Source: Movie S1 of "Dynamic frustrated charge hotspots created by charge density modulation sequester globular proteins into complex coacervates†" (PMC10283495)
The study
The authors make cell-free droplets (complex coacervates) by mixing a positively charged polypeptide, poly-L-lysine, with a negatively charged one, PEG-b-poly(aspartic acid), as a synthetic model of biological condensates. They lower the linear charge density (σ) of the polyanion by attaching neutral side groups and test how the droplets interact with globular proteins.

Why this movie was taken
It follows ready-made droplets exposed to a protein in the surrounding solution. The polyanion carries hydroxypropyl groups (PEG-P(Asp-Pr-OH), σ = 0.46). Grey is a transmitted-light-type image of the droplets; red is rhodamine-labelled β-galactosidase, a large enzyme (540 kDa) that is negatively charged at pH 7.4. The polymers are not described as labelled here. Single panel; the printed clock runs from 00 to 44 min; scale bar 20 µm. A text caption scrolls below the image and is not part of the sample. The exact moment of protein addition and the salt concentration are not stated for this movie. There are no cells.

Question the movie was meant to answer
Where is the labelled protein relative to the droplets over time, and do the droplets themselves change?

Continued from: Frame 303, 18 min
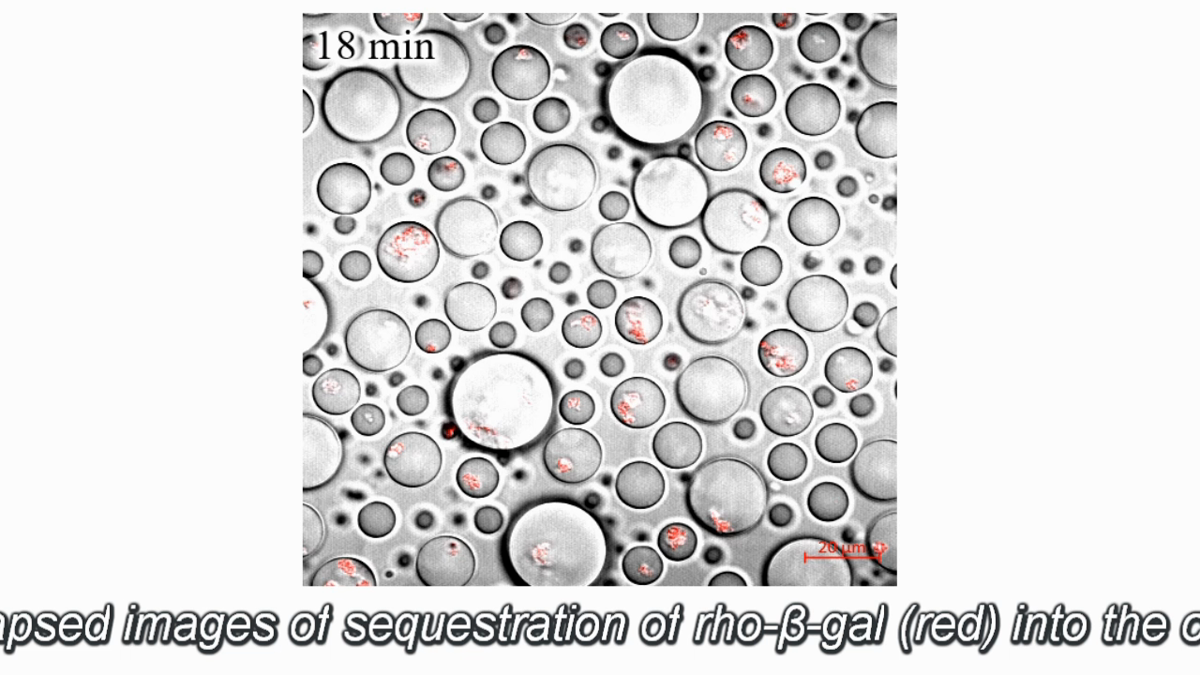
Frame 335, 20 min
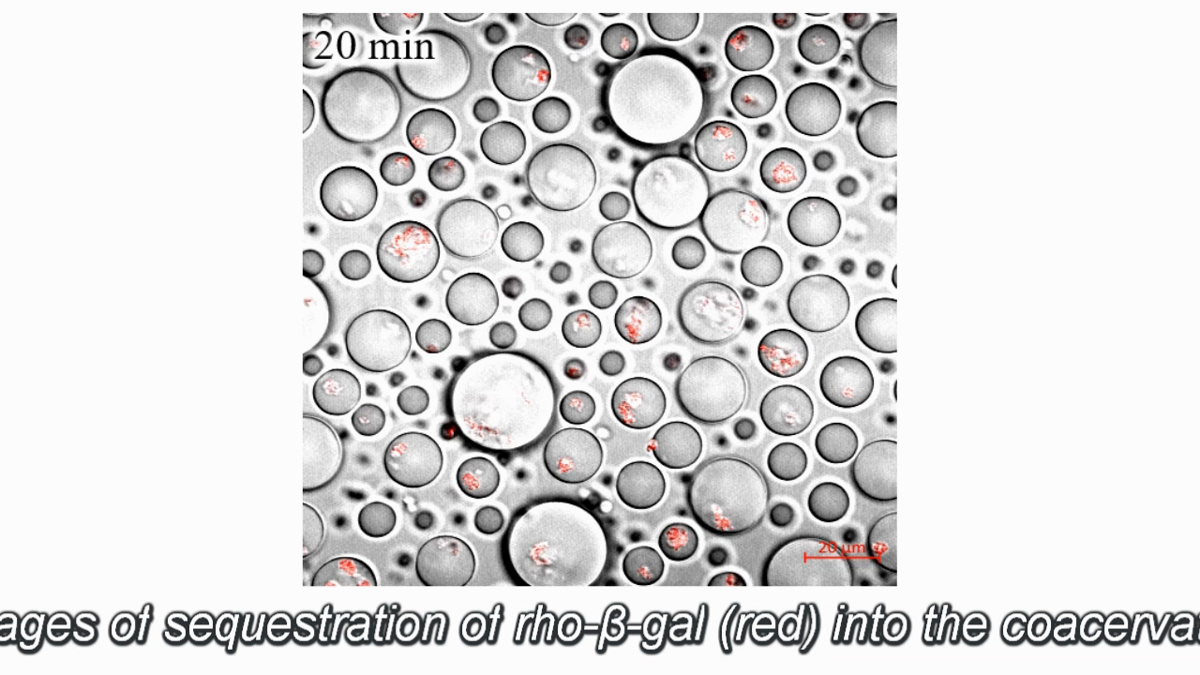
Capture of β-galactosidase clumps continues from the solution side. By 19 min, new label marked at least four droplets, including the lower margin of a previously clear small one beside the large central droplet and the edge of a 15 µm droplet near the top that already carried a little. By 20 min, a compact clump had docked on a clear droplet right of centre, still protruding into the solution while the rest of the outline stays round. This is probably early wetting, before engulfment.

Clumps already inside droplets hardly changed, keeping much the same patchy shape for two minutes. Internal rearrangement therefore seems to come mainly with engulfment or fusion, and the enzyme is not dispersing detectably at this timescale.

Fusion has slowed to small captures: at upper left and at right, droplets shifted toward small neighbours that vanished and enlarged slightly. Fewer close contacts, rather than stiffening, could explain this. There is still no labelled rim or general dissolution.

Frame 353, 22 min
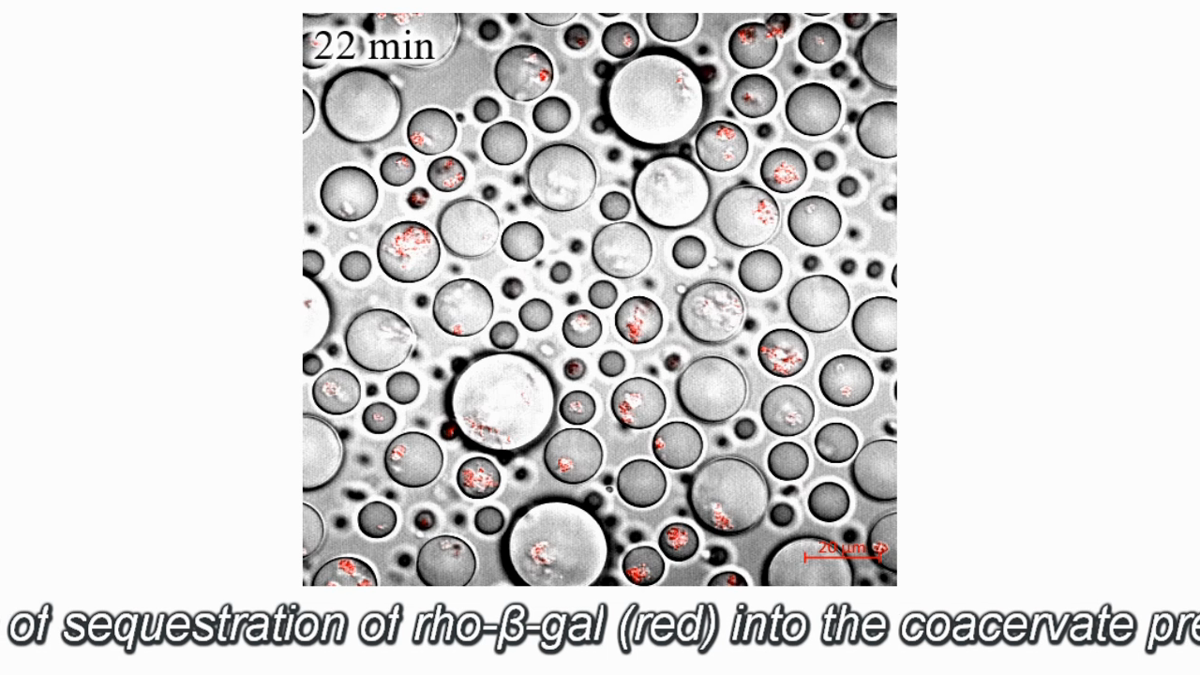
Β-Galactosidase clumps are passing from docking to engulfment within about a minute. The clump protruding from the droplet right of centre at 20 min lay just inside its margin by 21 min, beneath a smooth round outline, supporting the earlier reading of early wetting. New arrivals continue: label marked a small dark body at lower left at 21 min, where a bright out-of-focus body had hovered, and by 22 min a patch had appeared in the large upper droplet. Bright irregular material now deforms the edge of a left-side droplet, perhaps another docking clump, though it shows no clear label.

Fusion again redistributes label. Left of centre, a clear 13 µm droplet grew to about 15 µm as its label-bearing neighbour vanished between 21 and 22 min, leaving label at the margin facing that neighbour. At the upper-left edge, two droplets gave way to one larger label-bearing one. Large droplets therefore still flow and merge, weakening any case for stiffening. Label stays granular, without rims or general dissolution.

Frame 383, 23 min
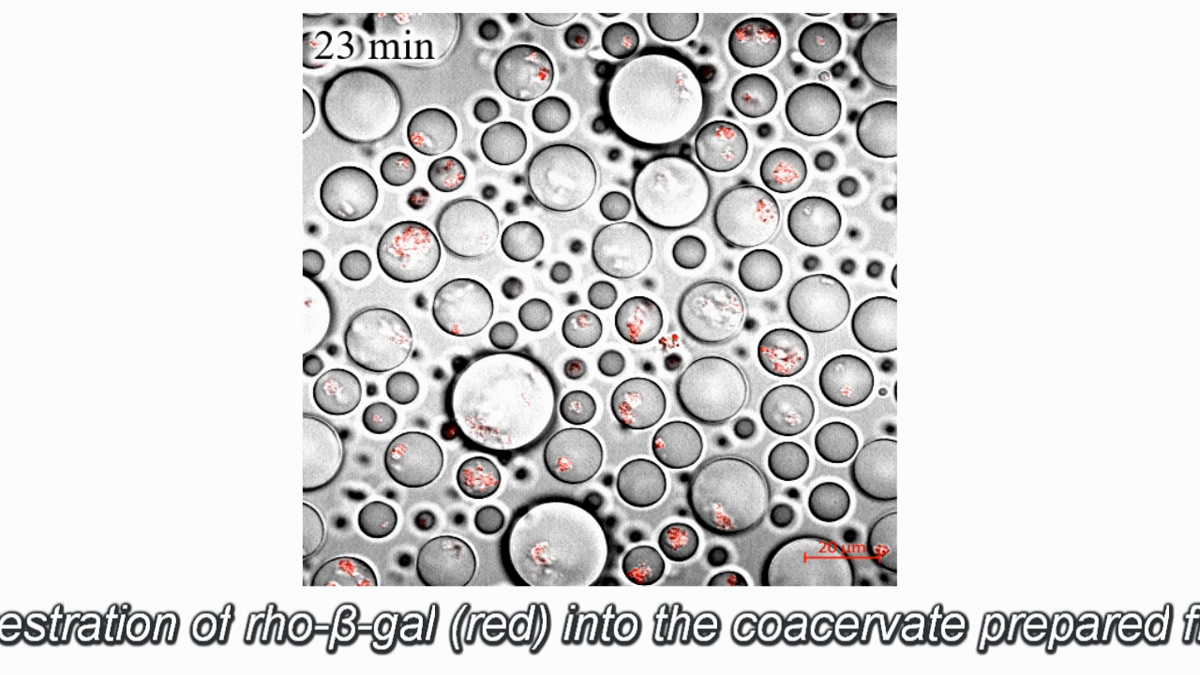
The droplets are wetting and swallowing β-galactosidase clumps within a single one-minute step. The 17 µm left-side droplet whose edge was deformed at 22 min is smooth and round again, with granular label just inside that margin. This supports the earlier suspicion that a clump was docking there: surface tension has drawn it in. Bright granular material reaches further inside than the visible label. It may still carry enzyme, because label cannot show where the transmitted image is already white; the displayed label likewise shrank in the brighter 21 min image and returned at 22 min.

At upper right, a droplet appears to have absorbed the small label-bearing body touching its edge. That body is gone, the host is round, and label now spreads along its upper interior, so fusion is still passing enzyme between droplets.

Delivery continues too: a ragged labelled clump has appeared in open solution right of centre, not yet wetted by a droplet. Elsewhere, patches kept their shapes, and no droplet shows even filling, a labelled rim or dissolution.

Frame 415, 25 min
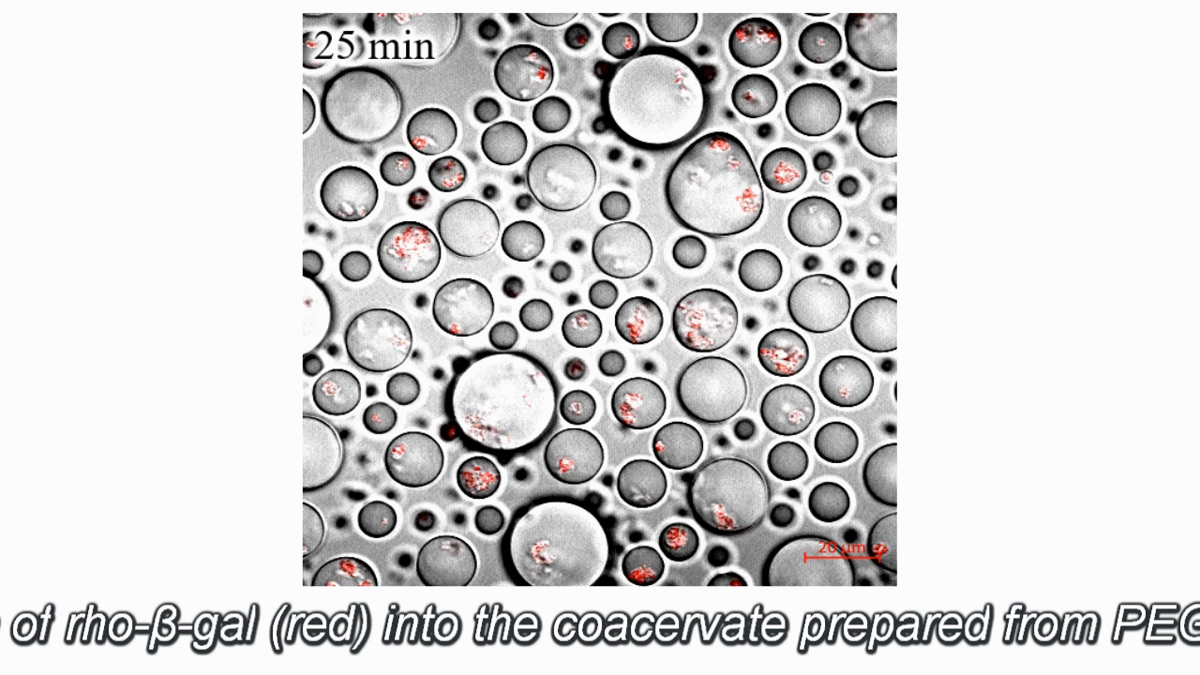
The droplets captured a free β-galactosidase clump, then three of them merged at once, so the labelled ones are still liquid. The ragged clump right of centre had left the solution by 24 min. The 16 µm droplet beside it had shifted toward it and now carried granular label, with an angular lower edge and a small nub. By 25 min its outline was round and the nub drawn in, another case of wetting followed by engulfment. The small dark droplet next to the clump vanished too, probably fusing with the same host.

Between 24 and 25 min, two labelled droplets and one holding bright granules without visible label, all at upper right, became a single droplet about 25 µm across, close to their combined volume. It is still rounded-triangular, probably caught mid-relaxation. Its label stays in separate patches facing where the two labelled parents lay, so the polymer merges well before the enzyme aggregates mix.

A small label-bearing body also appeared nearby, so delivery continues. There is no rim, even filling or dissolution.

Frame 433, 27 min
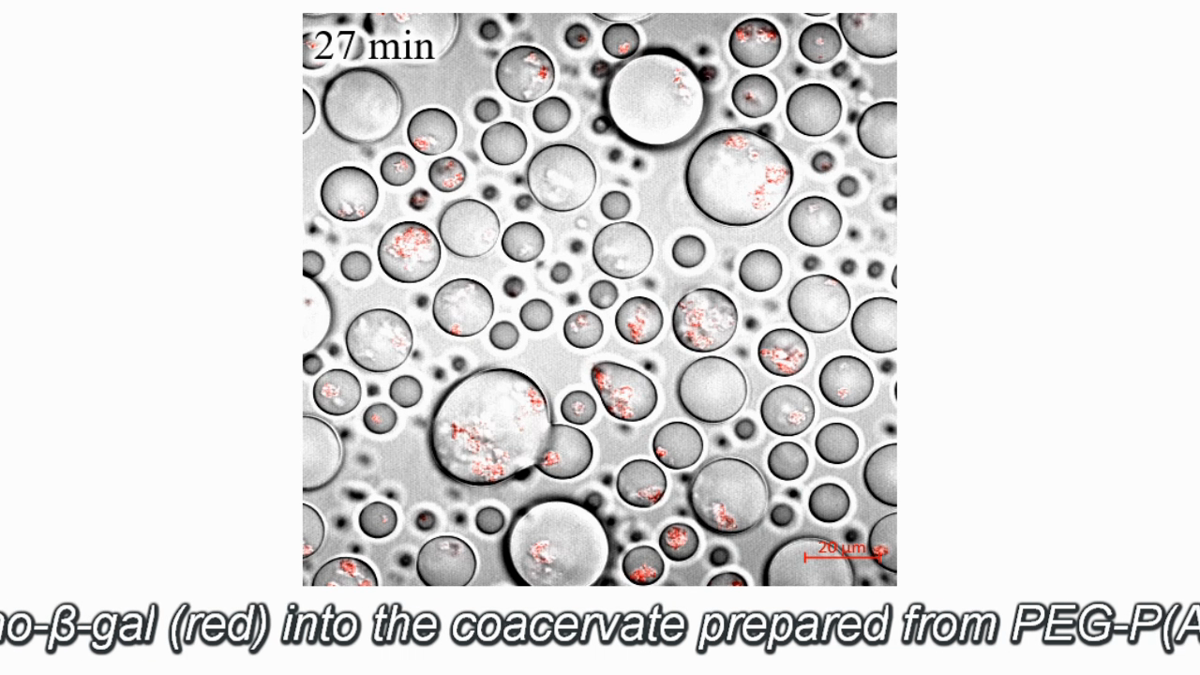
Fusion has picked up again and is gathering β-galactosidase clumps into fewer, larger hosts, so the slowdown noted at 20 min was not stiffening. By 26 min the rounded-triangular droplet had relaxed to a sphere about 26 µm across, shifting toward the labelled neighbour that vanished from its right; its label now lies mainly on that side.

Between 26 and 27 min the central large droplet moved toward two label-bearing droplets, which vanished as it widened from about 26 to 30 µm. It is slightly more than their volumes predict, perhaps because it also flattened on the glass or took in small droplets nearby. Its label remains in separate patches. Another labelled droplet now abuts it with its clump at the contact, so a further fusion may be starting.

Nearby, a labelled droplet is teardrop-shaped, its labelled tip pointing toward where a small labelled body vanished. That clump probably delays rounding. New label in a droplet below suggests delivery continues, without rims or general dissolution.

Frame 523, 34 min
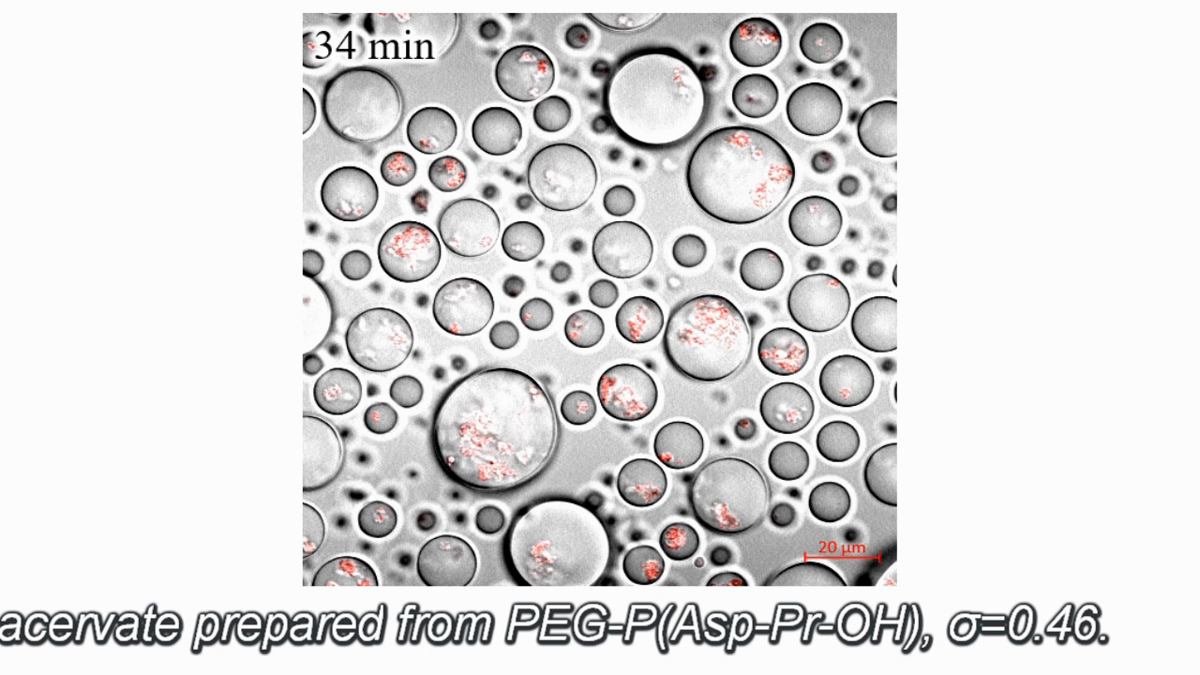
The droplets' polymer still flows and merges within about a minute, while their β-galactosidase clumps stay nearly fixed. By 28 min the central large droplet had absorbed its abutting labelled neighbour, as suspected, and the teardrop droplet had become round, so its clump had only delayed rounding.

A patched 16 µm droplet, its edge freshly deformed by bright material, touched a clear 17 µm neighbour at 28 min. By 29 min they formed one droplet of about 21 µm, matching their combined volume, with a slightly uneven upper edge that was smooth by 32 min. Its label has stayed in the half nearest the labelled parent through 34 min. That alone is not proof of aggregation: in a companion movie of this coacervate, the much smaller BSA took about four minutes to spread across a 13 µm droplet, so free β-galactosidase could need longer than five here. The label's fine grain is the stronger evidence. BSA became smooth as it spread, whereas these micrometre-sized granules persist, so the enzyme is probably held in aggregates or polylysine-rich complexes.

Elsewhere few patches moved from 29 min, but several small droplets gained label, so delivery continues more slowly. There is still no labelled rim, even filling or general dissolution.

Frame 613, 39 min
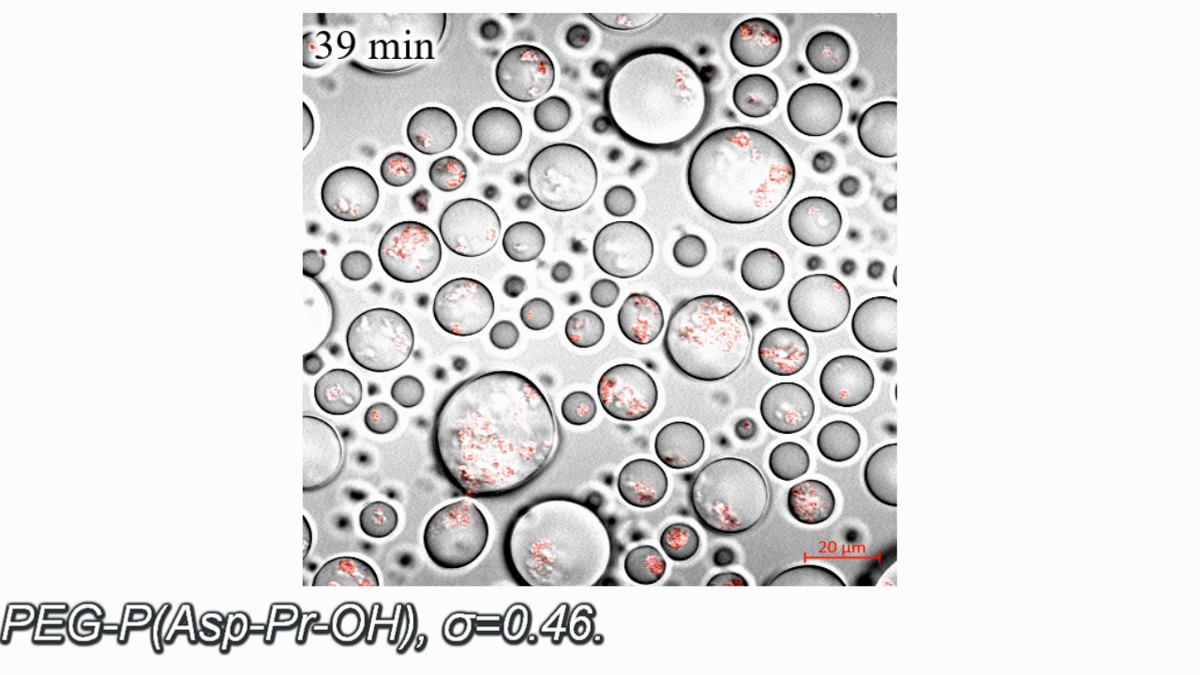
Β-Galactosidase clumps are still arriving after half an hour, in renewed bursts, and the droplets still swallow them quickly. At lower right, a clear 11 µm droplet had label on its edge at 37 min. By 38 min it had shifted toward a small neighbour that vanished, widened slightly and filled with granular label, while bright material still clung below. By 39 min its outline was clean and round. A ragged clump in open solution at 38 min was gone by 39 min, when the droplet beneath it had become taller and more heavily labelled, probably by capturing it.

Another clump, first seen at 37 min below the largest droplet, now appears to bridge it and a 15 µm droplet that had held only a small, faint patch. The latter has moved closer, gained much more label and apparently absorbed a small neighbour. Both hosts probably wet the clump, whose stiffness delays their fusion.

At upper left, a 20 µm droplet merged with one at the field's edge by 36 min, so the polymer stays liquid. Older patches barely moved, without rims or general dissolution.

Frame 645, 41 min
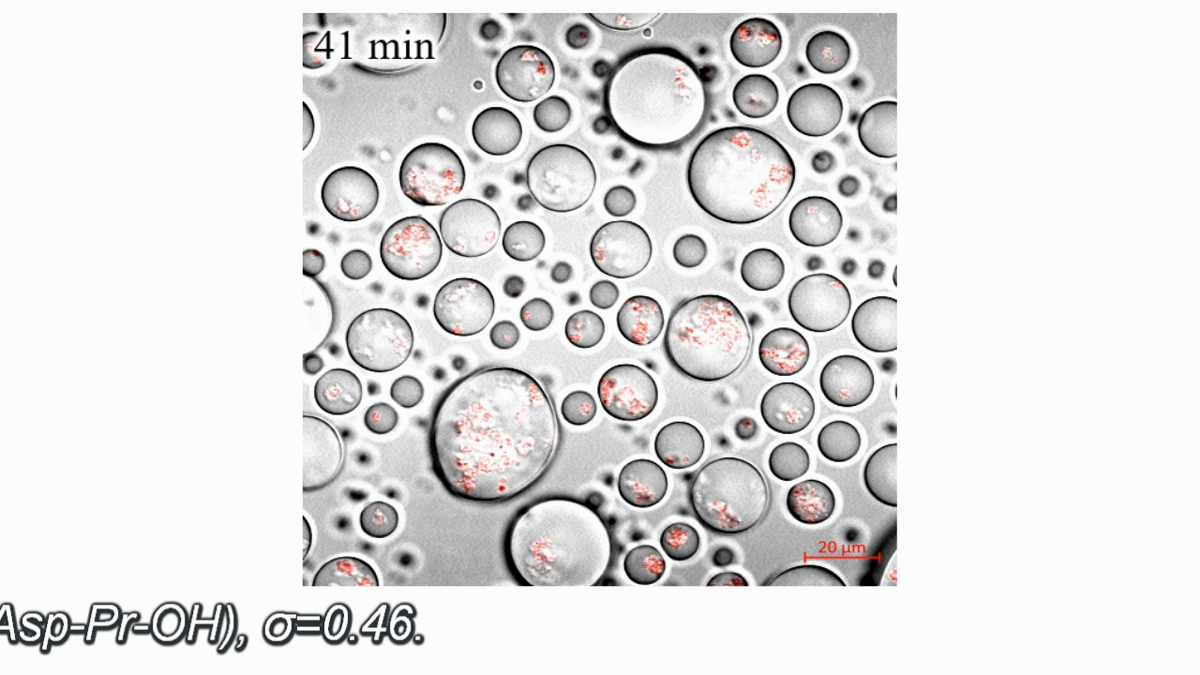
The clump-bridged pair has fused, so the β-galactosidase bridge only delayed merging and the polymer remains liquid. By 40 min the largest droplet had absorbed the 16 µm one below it and become about 34 µm across, roughly their combined volume. Its outline is still uneven at the lower left at 41 min, slower rounding than in smaller droplets. Relaxation time grows with size, but clumps at the margin or grip on the glass may also hold it. Its label remains in separate patches, including a compact spot near the margin where the partner joined.

At upper left, three neighbouring labelled droplets became one by 40 min, and the small dark body beneath them is gone. The product's lower edge was dark and ragged, then smooth by 41 min, when it measured about 17 µm, with granular label gathered in its lower half. That fits fusion followed by engulfment.

New label also marks the margin of a central droplet that had only bright, unlabelled material, and a small droplet nearby. Older patches barely moved, without rims, even filling or general dissolution.

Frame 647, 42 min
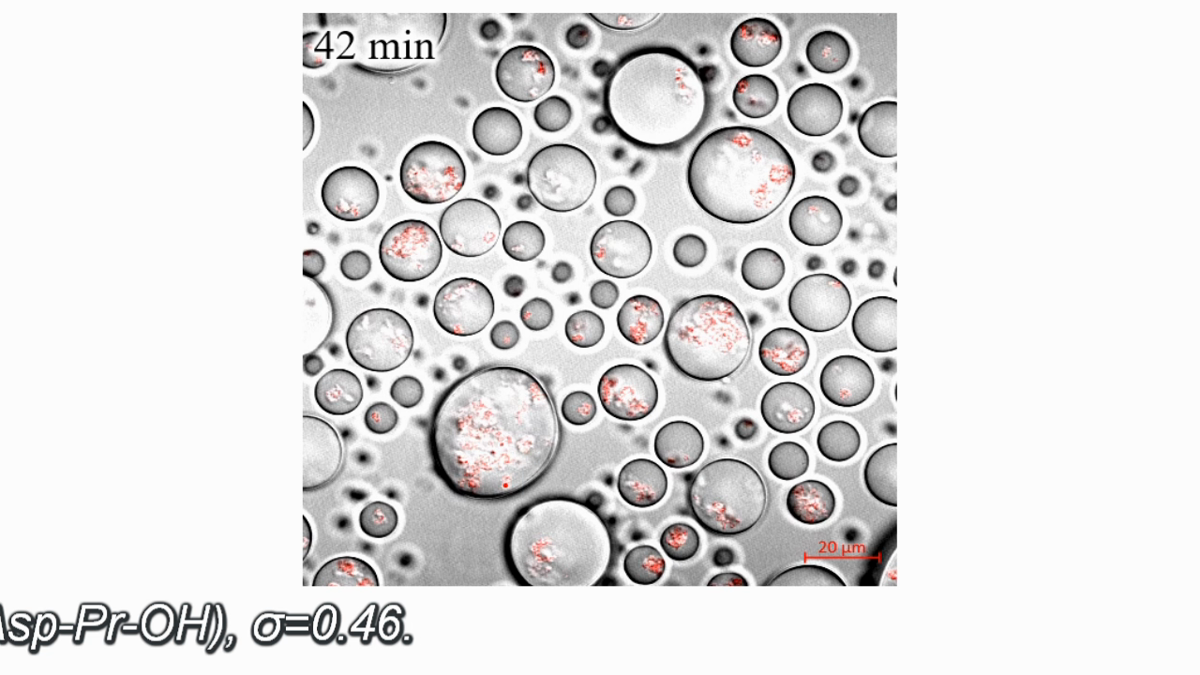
The system is nearly quiet over this minute. I can see no clear fusion between the larger droplets, and most β-galactosidase patches kept their shape, place and grain. One minute is too short to exclude slow diffusion of so large an enzyme, but the unchanged granules again fit aggregates or polylysine-rich complexes held together inside a fluid host.

The largest droplet is still relaxing after its merger, now slightly rounder but uneven and dark-edged at the lower left. Two minutes is long compared with smaller droplets, so material at that margin, or grip on the glass, is probably holding the edge in addition to the effect of size. Its compact labelled spot shifted only slightly and stayed separate from the granular patches.

At upper right, a small droplet that held a faint central speck now carries stronger label near its margin. A late-arriving clump is likely, though rotation or refocusing of older label could look the same. There is still no labelled rim, even filling or general dissolution.

